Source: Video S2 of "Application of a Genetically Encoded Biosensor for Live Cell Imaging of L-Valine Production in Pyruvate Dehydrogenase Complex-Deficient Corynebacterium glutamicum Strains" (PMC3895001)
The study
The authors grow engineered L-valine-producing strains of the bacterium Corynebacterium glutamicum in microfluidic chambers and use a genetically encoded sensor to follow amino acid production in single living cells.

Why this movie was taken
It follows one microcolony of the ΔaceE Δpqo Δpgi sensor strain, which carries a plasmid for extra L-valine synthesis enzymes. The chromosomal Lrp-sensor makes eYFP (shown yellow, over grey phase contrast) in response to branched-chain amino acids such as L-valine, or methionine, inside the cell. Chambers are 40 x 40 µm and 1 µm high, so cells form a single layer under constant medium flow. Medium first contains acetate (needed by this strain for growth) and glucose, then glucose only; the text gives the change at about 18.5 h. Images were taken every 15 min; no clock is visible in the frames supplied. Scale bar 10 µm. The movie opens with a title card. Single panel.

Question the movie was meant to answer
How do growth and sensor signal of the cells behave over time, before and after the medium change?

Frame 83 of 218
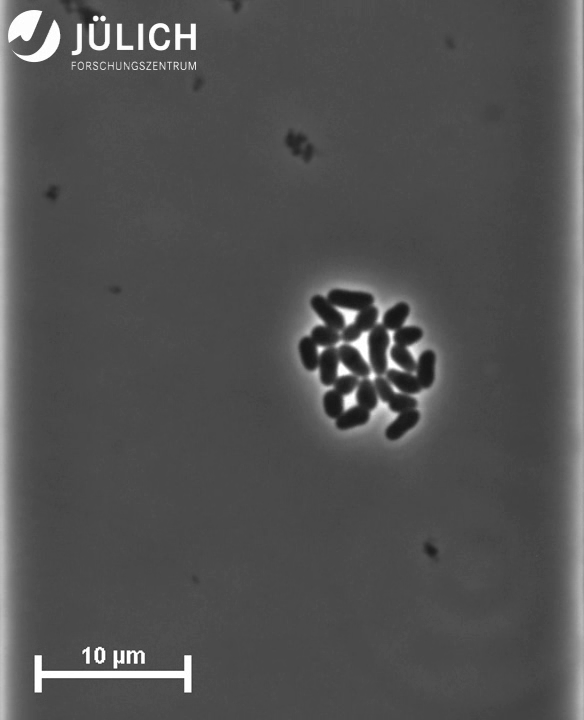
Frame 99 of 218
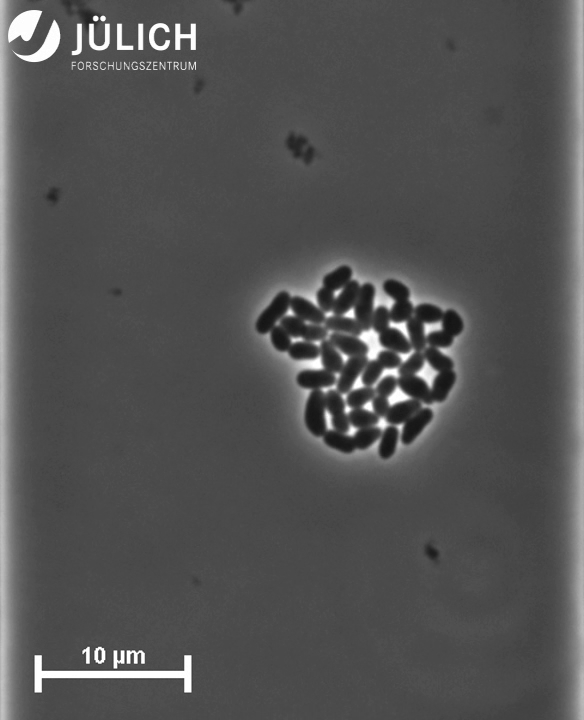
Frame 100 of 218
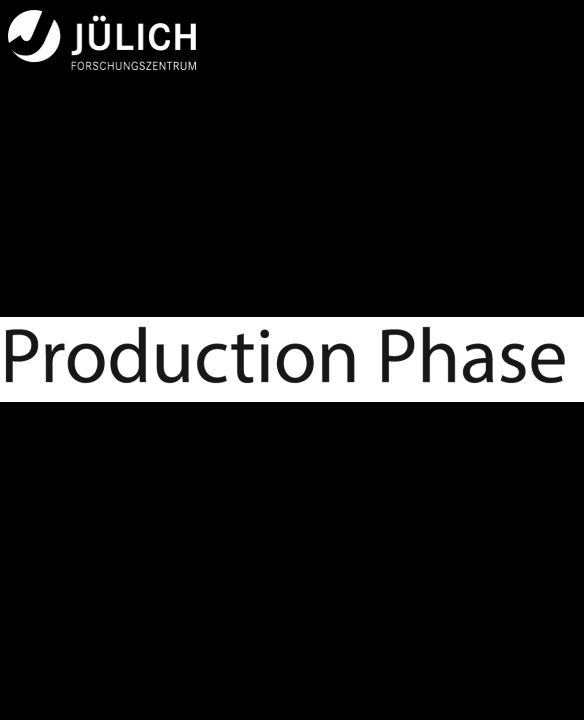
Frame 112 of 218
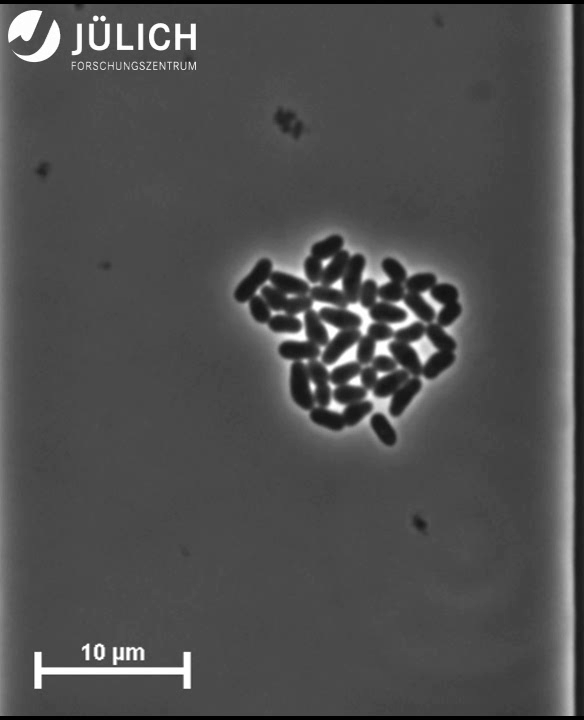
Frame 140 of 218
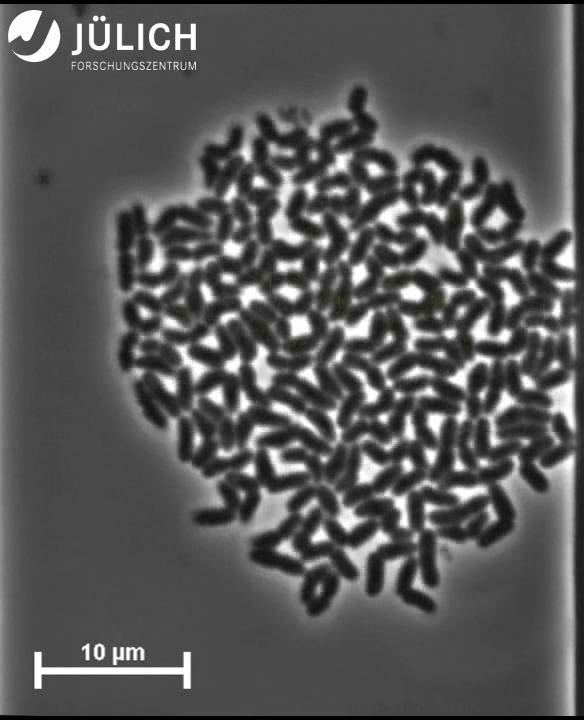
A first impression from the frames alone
Rods become longer after the nominal removal of acetate, reversing the shortening seen in the growth phase. Frames show stubby, often oval cells at 94-99, noticeably shorter than the founders at 27-32. By 118-131 most cells are long, straight rods again. The notes left open whether the doubled growth per image after the card is real or only a wider image spacing. A change in spacing alone cannot change cell length. Faster-growing bacteria are often larger (established knowledge), so the rebound is independent support for a real, transient growth acceleration or delayed division around the switch (inference). That would be the opposite of the expected immediate acetate starvation. Possible causes are release from growth limitation in the first phase, fresh medium delivery when syringes were exchanged, or altered division control in glucose.

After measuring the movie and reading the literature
One colony grows faster after acetate-removal label
In one colony growth per hour roughly doubled after the label announcing acetate removal, and cells in hand-corrected frames were modestly longer for a short time, but the lengthening was not independent of cell-cycle timing, was not seen in the two other colonies checked, and its cause is unknown.

What is missing comes first. No cell was tracked from birth to division, my length corrections were unblinded, and no flow or acetate measurement or mock switch exists. The uncorrected length trace goes against a distinct rebound: it oscillates, its value at frame 118 equals that at frame 82 (2.09 and 2.08 µm), and it falls again by 124-130. The effect was not seen in 2 of 2 other colonies checked.

The first reader saw stubby cells before the production-phase card and longer rods after it, and took this as independent support for faster growth. In hand-corrected frames of this one colony mean length rose from 2.06 µm (32 cells, frame 96) to 2.23 (44, frame 114, not significant) and 2.57 (52, frame 118), with width near 0.96 µm throughout. The rebound is partial, since founders reached 3.7 µm. Divisions cluster around frames 97-112, so part or all of it may be cell-cycle timing. Long rods through frame 131 are not established.

Growth is the firmer result. Area per image rose from about 0.06 ln-units to 0.10-0.18 after the card. Hour labels in Fig 2C test the spacing: the 19 h panel matches frame 99 and the 27 h panel about frame 148-152, by eye. Growth is 0.11 per hour before and 0.23 after, so wider spacing does not explain it. This is 1 of 1 measured colony.

In Video S1, one ΔaceE colony, growth falls within a few images of the card and cells shorten; it regrows much later. In Video S3, another colony of the present strain, little expansion follows the card by eye, though it could not be measured.

The cause is untested. In Fig 2B the sensor stays flat for about five hours in 3 of 3 plotted colonies of this strain, while ΔaceE responds quickly. A silent sensor with continued growth suggests cells not yet short of acetyl-CoA (inference). Renewed supply with lingering acetate is the leading guess; relief from acetate inhibition, known in another mutant, and protocatechuate as a carbon source, suggested by the authors for rare cells, remain open.

The paper says cells gradually stopped growing. Fig 2C contains the expansion without comment. What is left as new is narrow: in this colony the 'production phase' begins with hours of faster growth. A mock switch with a flow tracer would decide the cause.

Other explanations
1. Cell-cycle sampling alone gives the length change. For: the automatic trace oscillates and frame 82 equals 118; divisions cluster around 97-112. Against: curated 96 and 118 differ by 25% and area per cell rises from 1.61 to 2.01 µm². About 0.4. It cannot explain the growth rate.
2. Wider image spacing. Against: spacing from Fig 2C labels is shorter after the card, and Video S1, of similar format, slows at its card (0.10 -> 0.05 -> 0.03 per image). About 0.07.
3. Relief from acetate inhibition, or better glucose use, in this genotype. For: strain difference; acetate acts as an uncoupler in a ΔcyaB mutant. Against: the strain lacks aceE and pqo and needs acetate; it grows normally in acetate-glucose batch; Video S3 does not show it by eye. About 0.1-0.15.
4. Another acetyl-CoA source, such as protocatechuate supplied with the flow; the paper suggests this for rare slow-growing cells. Presumably present before the switch too, so it explains persistence better than acceleration. About 0.15.
5. Focus or halo artefact. Inner cells look smaller inside the bright halo (1.88 x 0.89 against 2.24 x 1.05 µm at frame 96), which adds to the stubby look. Constant width argues against it as main cause; about 0.1.

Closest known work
Nearest opened: PMC3895001 (source; read and figures seen). Same colony in Fig 2C at 19 and 27 h. What is left as new is only the measured doubling of growth per hour after the switch in this one colony, and a modest, uncertain length rise. PMC7026483 (opened, passages): acetate inhibits a C. glutamicum ΔcyaB mutant by uncoupling; different mutant, batch culture, no switch or cell length in the passages read. PMC8594916 (abstract only): asymptotically linear single-cell growth in C. glutamicum. PMC10793411 (abstract only): size control and division in C. glutamicum. PMC6691914 (abstract only): protocatechuate called a growth-boosting additive. That faster-growing bacteria are often larger is established knowledge, not tested here. Four searches found no report of acceleration on acetate withdrawal in this strain; that is a limited search.

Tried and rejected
Automatic segmentation without merging, and solidity-based merging: both split long or bent rods in late frames, so late lengths are biased low and are not evidence of shortening. First Video S1 area trace failed because the largest-object filter dropped parts of the colony; replaced by a check. Video S3 area trace failed from frame 61; only the visual comparison is used. Video frames as time units: rejected, each image appears in about two frames. Fig 2C panels at 36 and 45 h: no uniform spacing by eye, not used. Tracking of single cells from birth to division was not done.

